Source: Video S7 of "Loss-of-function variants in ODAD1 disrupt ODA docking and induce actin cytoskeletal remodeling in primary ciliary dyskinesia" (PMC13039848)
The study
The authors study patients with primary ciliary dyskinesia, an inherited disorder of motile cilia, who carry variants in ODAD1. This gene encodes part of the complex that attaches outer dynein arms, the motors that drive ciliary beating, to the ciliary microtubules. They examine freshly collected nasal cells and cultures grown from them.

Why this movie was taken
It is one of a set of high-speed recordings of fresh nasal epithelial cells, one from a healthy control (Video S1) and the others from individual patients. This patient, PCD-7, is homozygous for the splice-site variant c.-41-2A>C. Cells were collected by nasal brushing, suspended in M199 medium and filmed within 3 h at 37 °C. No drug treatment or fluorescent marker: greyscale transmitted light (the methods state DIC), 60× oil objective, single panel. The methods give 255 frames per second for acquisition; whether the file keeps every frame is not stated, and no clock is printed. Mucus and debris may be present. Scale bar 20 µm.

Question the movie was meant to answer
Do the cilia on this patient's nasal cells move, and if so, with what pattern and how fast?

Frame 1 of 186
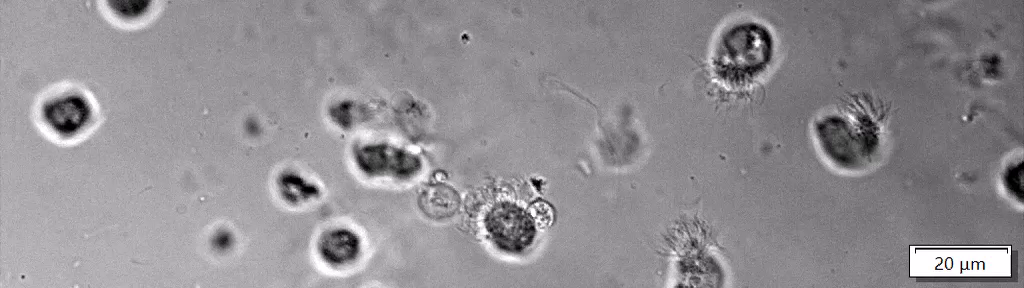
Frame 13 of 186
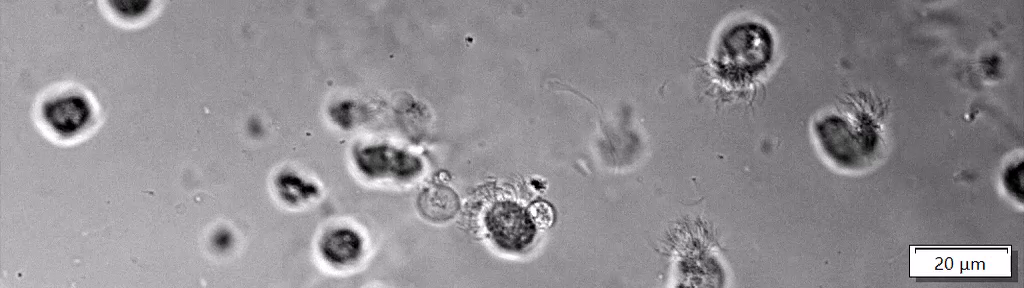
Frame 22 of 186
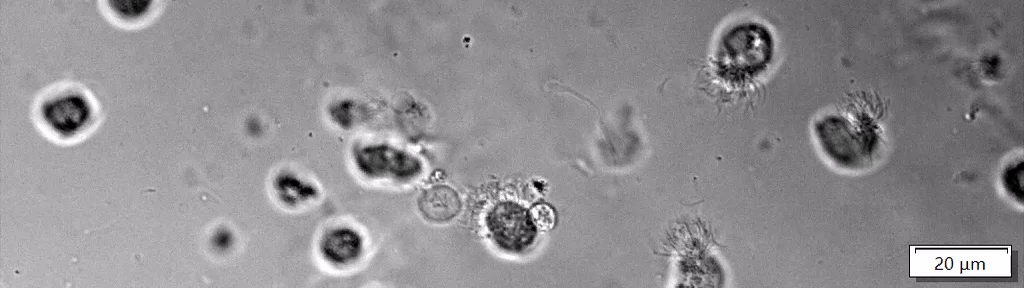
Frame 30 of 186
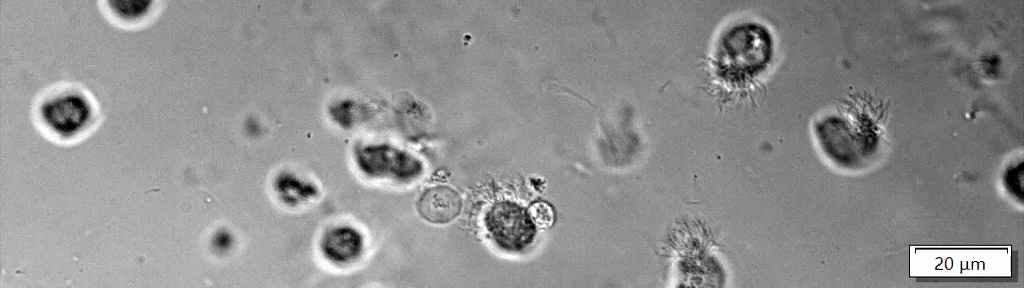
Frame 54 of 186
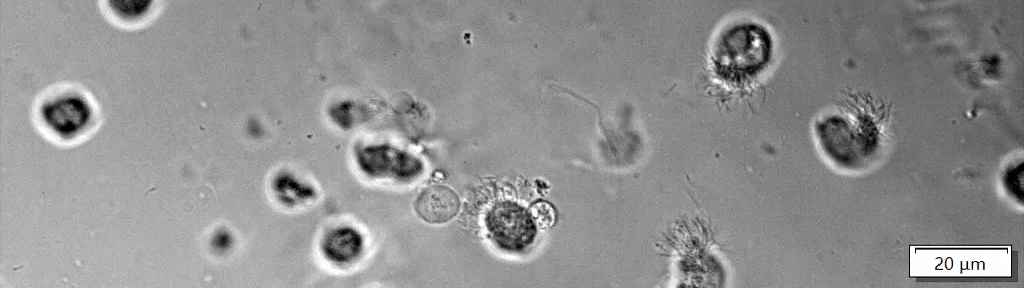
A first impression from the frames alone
Residual ciliary activity differs from cell to cell in one homozygous sample. Seen: the central cell's curved strands bunch, separate and change outline while the debris and pale body touching them rock. The other tufts stay splayed, with only slight tip changes. Known: ODAD1 helps dock outer dynein arms, and inner arms can remain when outer arms are lost. Inference: a variable amount of correctly spliced ODAD1 per cell could leave some axonemes above a motility threshold. Unequal brushing injury, or a looser cell that rocks passively, would look similar. A switch-like threshold between cells would be new and is not covered by the background.

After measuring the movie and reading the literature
One patient cell beats weakly; three do not
In one movie of nasal cells from a patient with a faulty cilia gene, 1 of 4 in-focus ciliated cells shows weak rhythmic motion while 3 of 4 show only slow, random jiggling, a spread between cells that the paper already plots.

The tests that would show cause (viability, axonemal staining, other focal planes, many fields) cannot be run on this movie, so only the motion itself is judged here.

Do the cells in this brushing differ in activity? Yes, for 1 of 4 in-focus ciliated cells in one field. I tracked each cell body, removed its translation and rotation, and measured what remained in the tuft. The central cell rocks with a rhythm, strongest near 0.16 cycles per frame; the other three drift like non-ciliated cells. With body motion removed, the central tuft still moves about 2.5 times as much as the others, with about tenfold more power in the rhythmic band. The motion is not shared with other objects in the field. Three results weaken this. The cell's interior also keeps residual flow, the attached debris moves more than the tuft, and the tuft's own rhythm is weak after registration. Tilting out of plane could therefore supply part of the fringe motion. I put active beating at about 75%.

The contrast repeats in 0 of 5 other movies, most of which cannot test it. Control tufts beat and the same patient's cultured epithelium is still, so the measure works in both directions. PCD-8 and PCD-9 ciliated cells move without a clear beat peak or a still neighbour. In PCD-1 the whole field oscillates together.

Why one cell? Axonemes with this variant lack outer arms but keep inner arms, which may permit weak beating. Cultured PCD-7 cilia are nevertheless still, so inner arms are not enough as an explanation. The paper points to mixed maturity, mechanical stimulation and debris in brushings, and the moving cell is the one carrying debris. All of this is inference.

The proposed switch, correctly spliced ODAD1 crossing a threshold in some cells, is not supported. Nasal transcript for this variant is near 2% of control in other patients, protein and docked outer arms are absent in culture, and the 24 PCD-7 bundles form a spread and not two groups. PCD-2, with another variant, does look two-valued, so bimodality is not excluded for ODAD1 patients generally.

Is it new? No. Fig 2d already plots PCD-7 bundles from zero to nearly 8 Hz, and earlier ODAD1 patients are described as mostly immotile with a few stiffly beating cilia. What is left is an illustration within one field, and a reminder that the flat PCD-7 kymograph in Fig 2c does not represent every cell.

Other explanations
1. Variable correctly spliced ODAD1 per cell with a switch-like threshold (first reader): not tested by the movie. Against: c.-41-2A>C nasal transcript is near 0.02 of control (graph reading; gel lanes PCD-4 and PCD-5, not PCD-7; Fig S1b-c); the sequenced transcript lacks 19 nt of exon 2; protein and docked outer arms absent in cultures. PCD-7's 24 bundles in Fig 2d look spread and not two-valued. PCD-2, another variant, does look two-valued, which a threshold or a viability difference would both give. The deletion lies before the start codon, so trace protein is not formally excluded. About 4%.
2. Brownian rocking of a loose cell: rejected by the oscillatory displacement curve and peaks. Under 5%.
3. Stage vibration, flow or repeated frames: rejected here. Under 3%.
4. Cell shaken by something out of focus or by attached debris, tuft motion being out-of-plane tilt: open, and favoured by the body-interior residual and lively debris. About 17%.
5. The three still cells are injured or dying: fits the best explanation; no dye, not testable.

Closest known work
Nearest: PMC13039848 (source, opened): same patient and same bundle-to-bundle spread in Fig 2d. Left as new: only that moving and still cells can be seen side by side in one field, which is an illustration.
PMC8835943 (opened): describes earlier ODAD1 patients as mostly immotile with a few cilia showing stiff, dyskinetic beating, the same kind of finding; its own case c.1502+5G>A beats widely through a truncated protein, and it found little evidence of normal full-length transcript.
PMC10651219 (opened): c.71-2A>C; c.598-2A>C, 0.78 ± 0.56 Hz, outer arms on some axonemes only; explained by partly functional truncated protein, not per-cell correct splicing.
PMC5349678 (abstract only): Chlamydomonas oda3 lacking outer arms and docking complex swims slowly and jerkily.

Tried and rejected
Brownian rocking, stage vibration and repeated frames for the main movie. Linear regression for tilt did not explain the tuft motion, but body terms are a weak proxy, and in the quiet cells it only added noise. Arc kymographs after registration were too blurred to give a waveform. Beat frequency in Hz abandoned because the frame interval is unknown. PCD-1 as a repeat was rejected: its non-ciliated cell and particles move in step with the ciliated cell, so that movie should not be read as beating without background subtraction. PCD-8 and PCD-9 as repeats were rejected for lack of a still ciliated neighbour and of a clear beat peak.

